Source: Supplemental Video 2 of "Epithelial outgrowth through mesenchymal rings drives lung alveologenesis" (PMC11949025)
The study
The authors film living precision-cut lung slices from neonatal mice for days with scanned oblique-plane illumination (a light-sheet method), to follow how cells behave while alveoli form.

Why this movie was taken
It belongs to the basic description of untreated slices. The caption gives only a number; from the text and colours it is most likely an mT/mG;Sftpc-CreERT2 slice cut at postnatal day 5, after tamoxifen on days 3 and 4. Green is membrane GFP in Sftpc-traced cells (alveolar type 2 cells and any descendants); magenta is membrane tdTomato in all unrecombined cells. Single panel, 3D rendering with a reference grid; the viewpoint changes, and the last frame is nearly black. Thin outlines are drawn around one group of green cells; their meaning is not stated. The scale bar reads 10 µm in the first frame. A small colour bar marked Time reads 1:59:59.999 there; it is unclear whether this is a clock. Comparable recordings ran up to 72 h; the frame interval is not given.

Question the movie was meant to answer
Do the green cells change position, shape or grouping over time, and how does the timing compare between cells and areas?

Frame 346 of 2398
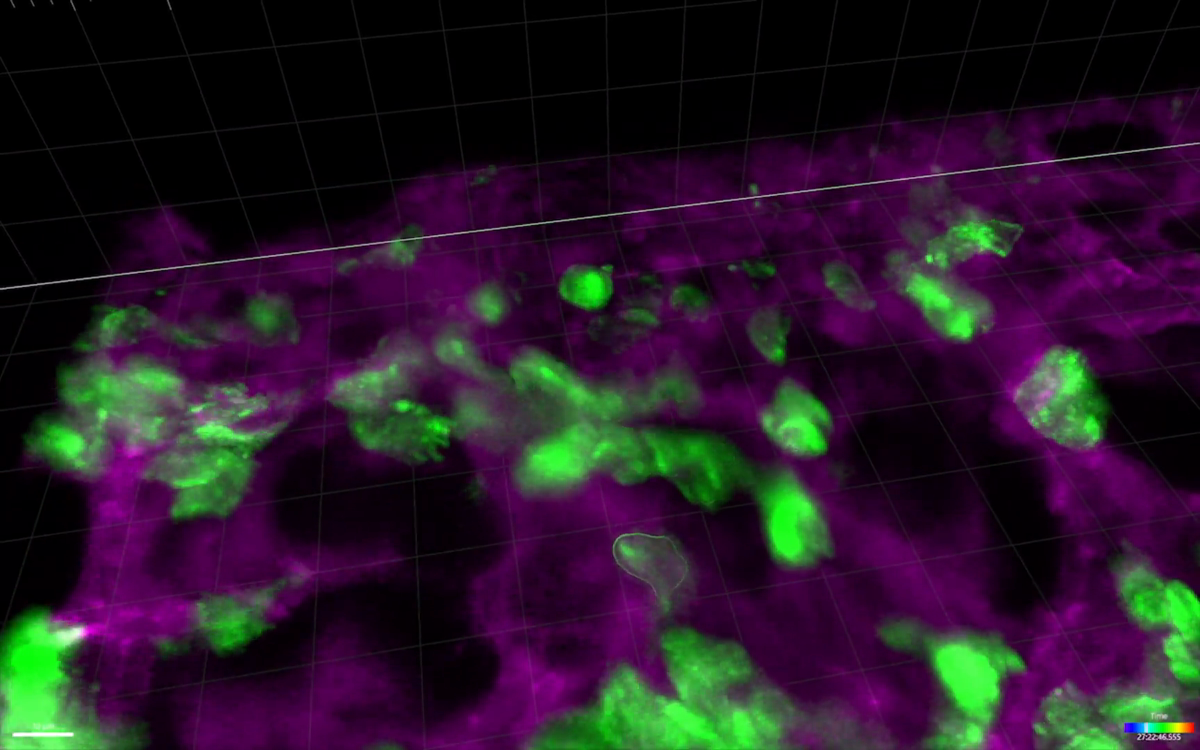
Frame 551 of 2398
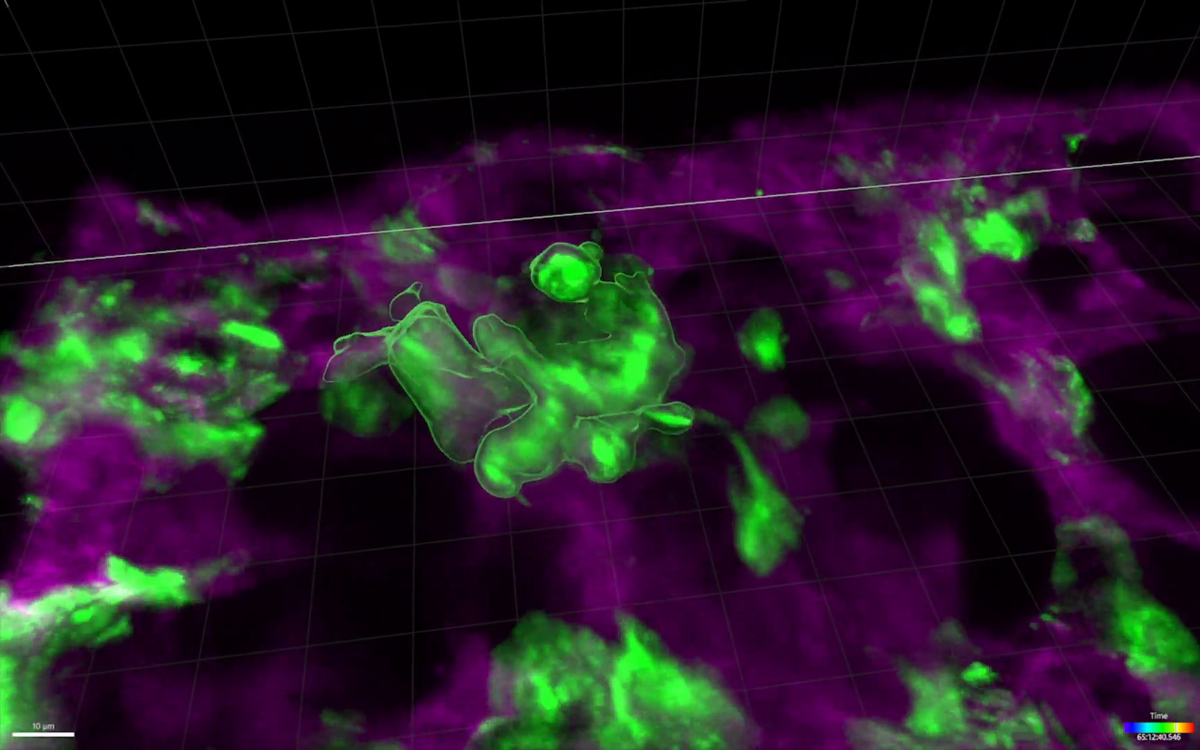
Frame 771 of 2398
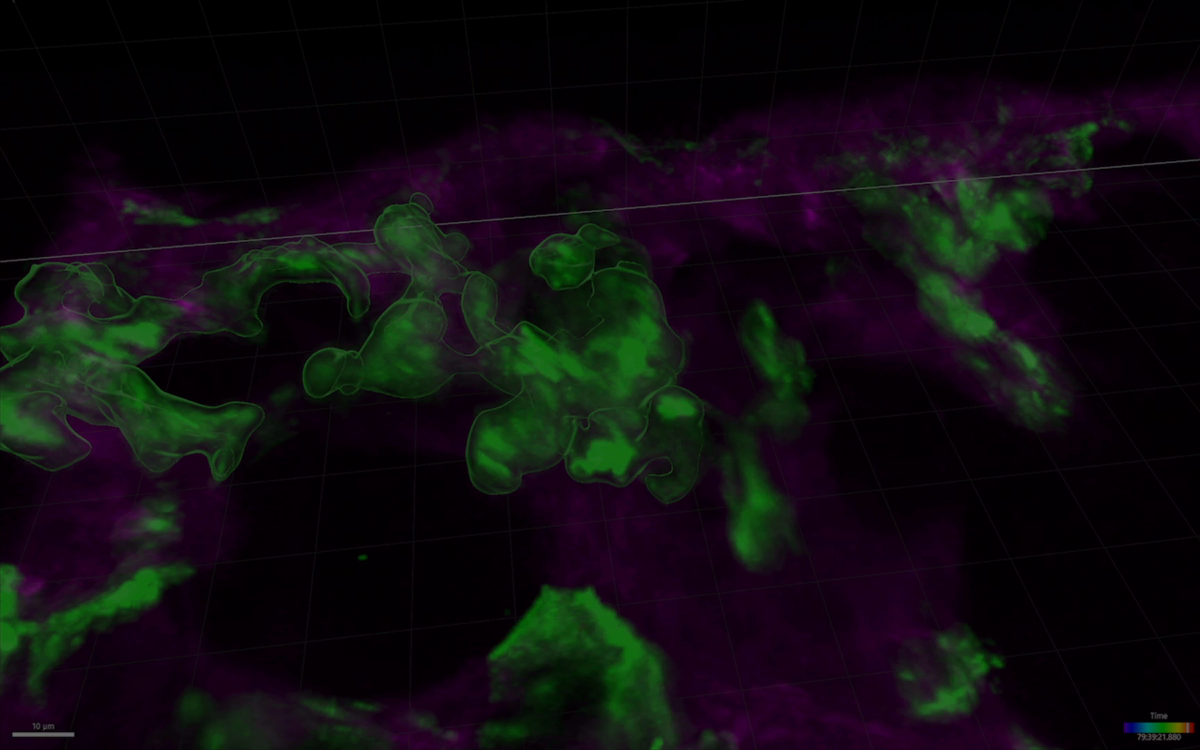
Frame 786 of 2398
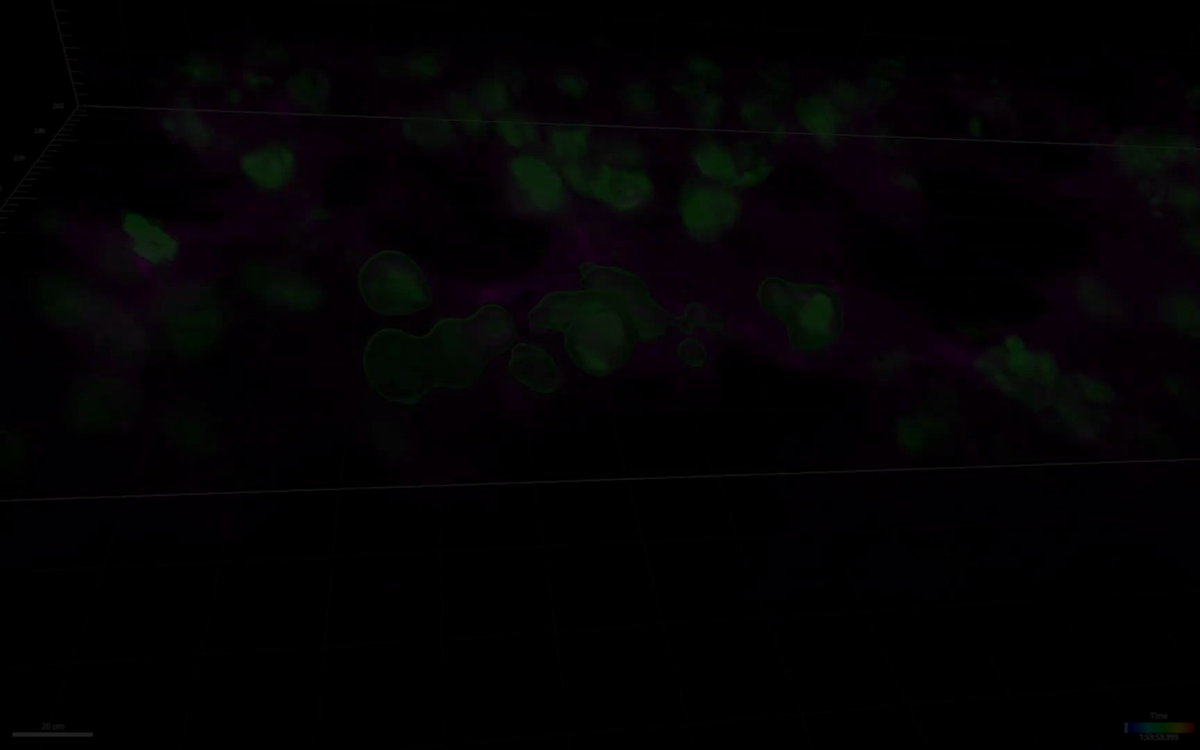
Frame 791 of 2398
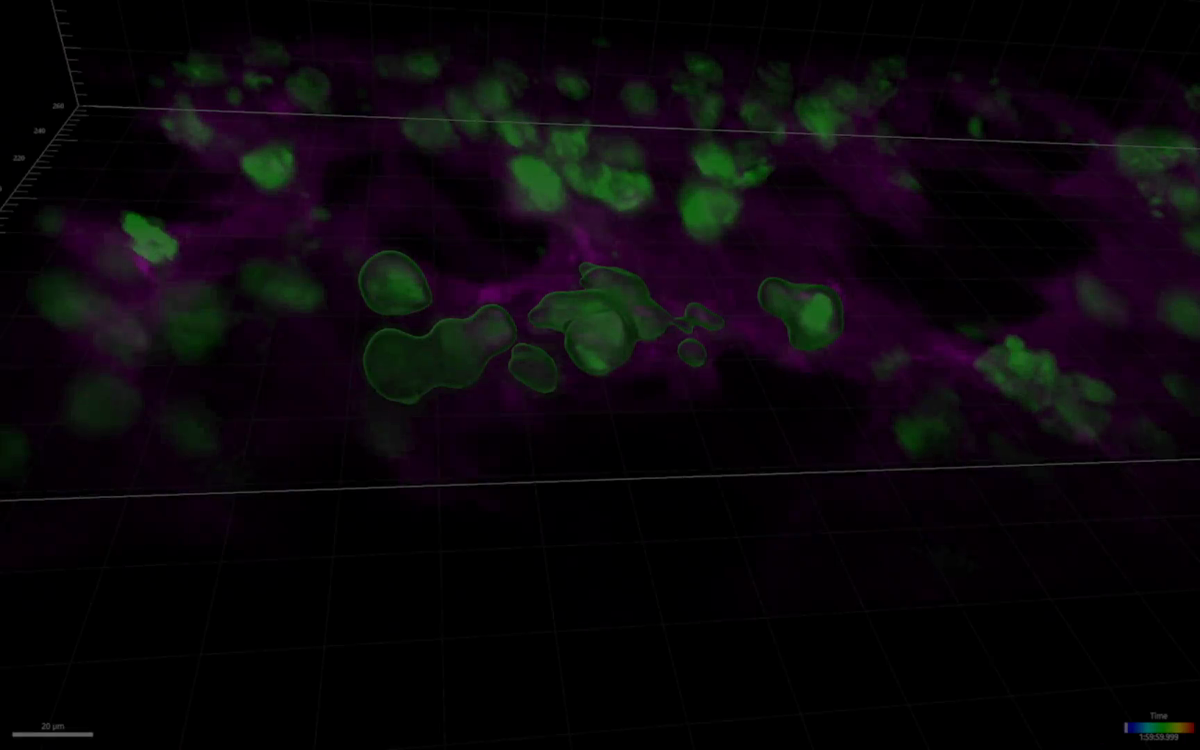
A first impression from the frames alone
Sheet-like spreading reverses in one group but persists on a nearby septum. Seen: one side of the group thins into a dim sheet with tdTomato visible through it (frames 411-551), then gathers into a thicker, brighter lobe on a narrow bridge (616-771). Over the same hours the cell on the distant septum goes from compact to a streaked layer along the wall and stays thin. Known: AT2-to-AT1 differentiation involves flattening. Inference: thinning may be a probing state that can be undone, and attachment to a septum may stabilise it. Folding, edge-on viewing or depth drift could mimic retraction.

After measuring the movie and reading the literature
A thin lung-cell sheet partly pulls back late
In one filmed slice of newborn mouse lung, one edge of a thin sheet of traced lining cells pulled back by roughly a cell width over the last ten hours, but no cell was shown to round up again, and nothing tested whether a wall holds other cells flat.

What cannot be tested comes first. The movie is a rendering with one colour for all traced cells, so thickness, surface area, cell borders and fate are out of reach. Reversal of flattening, and stabilisation by a wall, both remain untested.

What is seen is narrower: in one of two spread structures followed in detail, in one slice, a thin sheet's edge pulls back. The colour bar is a clock. The sheet is present from about 32 h, and data end at 79.7 h, frame 637; later frames in the cited range are a hold and a fade.

Between about 70 and 80 h the lower edge moves up 65-67 pixels, about 10 micrometres, while the field drifts 2-3 pixels. Clip 3 replays the same hours from another angle, without an outline on this group, and the edge recedes there too. Video 1, a third angle, shows a narrowing waist, but the upper part widens and green area does not fall. So an edge withdraws or relocates; rounding is shown in neither structure.

The brighter lobe does not hold up well. The ridge window is brightest before the retreat, and a neighbouring cell joins the final outline.

I first thought the opening airspace carried the sheet away. A further test weakens that. In the lower sheet window green falls from 41 to 1 while tdTomato stays (38 to 44). In the middle of the sheet both fall, and one of four control septa also loses tdTomato, so wall movement still contributes or confuses. Two other thin extensions lose green as well, a bridge in clip 2 and an arm in clip 1, but I picked those windows because their outlines had changed, so they give no rate.

The contrast with the 'persisting' cell is one against one. That cell appears to be the paper's showcase (Fig. 2C), and its plotted sphericity dips, recovers, falls to about 0.50 and rises to about 0.59. It is not simply stable, and green leaves places where wall signal remains. Both speak mildly against attachment as a lock.

The paper shows what appears to be this group in Fig. 3C with no panel between 51 and 78 h. It states that initially flat cells never became rounder, and that cells reverted after early elongation under CHIR. Supplemental Fig. 2 and 3 stop at 39-43 h. What is left as new is a single late edge withdrawal in an untreated slice. Measuring the raw volumes, with several colours, would decide whether any cell truly un-flattens.

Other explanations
(1) True reversal of flattening by one cell, about 15%. For: narrow bridge, area loss in clip 1. Against: no brightness gain in the ridge window, no area loss in Video 1, one colour for all cells.
(2) Thin sheet and final lobe are partly different cells, about 15%. For: the outline takes in neighbours at 557, 597 and 629; surfaces made by local thresholding. Against: the rim also recedes in un-outlined clip 3.
(3) The wall itself opens or deteriorates and carries the sheet, about 7%. For: mid-sheet tdTomato 74 to 33, one control septum 63 to 24, clip 3 controls also falling; voids enlarge late by eye. Against: tdTomato stays in the lower sheet window (38 to 44). My first report favoured this; the added test weakens it.
(4) Folding, edge-on view, drift or bleaching alone, about 3%. For: alignment jumps of 3-6 px at 289, 325, 377, 529; the ridge looks edge-on in clip 2. Against: no such jump during 577-637, whole-frame green stable, 30.2 to 30.3.
Septal attachment as stabiliser: one group against one cell, no measure of attachment. Green leaves windows where tdTomato stays, and the comparator becomes less flat late. Both speak mildly against it.

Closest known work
Nearest: PMC11949025 (source; passages and figures opened). Same: flattening, asynchronous timing, reversion of early elongation under CHIR, a sphericity dip and recovery in Fig. 2D. New: only that in this untreated slice one sheet edge withdraws at about 70-80 h on the clock.
PMC6414680 (opened by passages): live P3-P4 slices up to 19 h, clustering, hollowing, cell extension along a wall. Differs: the passages read describe no withdrawal.
PMC10947970 (opened by passages): AT1 spreading and AT1-to-AT2 reprogramming after Tgfbr2 loss or reduced prenatal stretch. Differs: fate markers and cultured cells, not a live sheet edge.
PMC7463699, PMC3507925 (search results only): spreading and retraction of cultured cells.

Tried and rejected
Drift: 2-3 px against 65-67 px. View angle alone: rejected with clip 3 and Video 1. Outline alone: clip 3 has none on this group. Brightening as thickening: not seen in a fixed window. Wall opening as the leading account: demoted, tdTomato stays in the lower sheet window. Clip 2 bridge and clip 1 arm: raw green loss checked, but windows chosen after seeing the outlines change, and cells may simply have moved, so not counted as repeats.

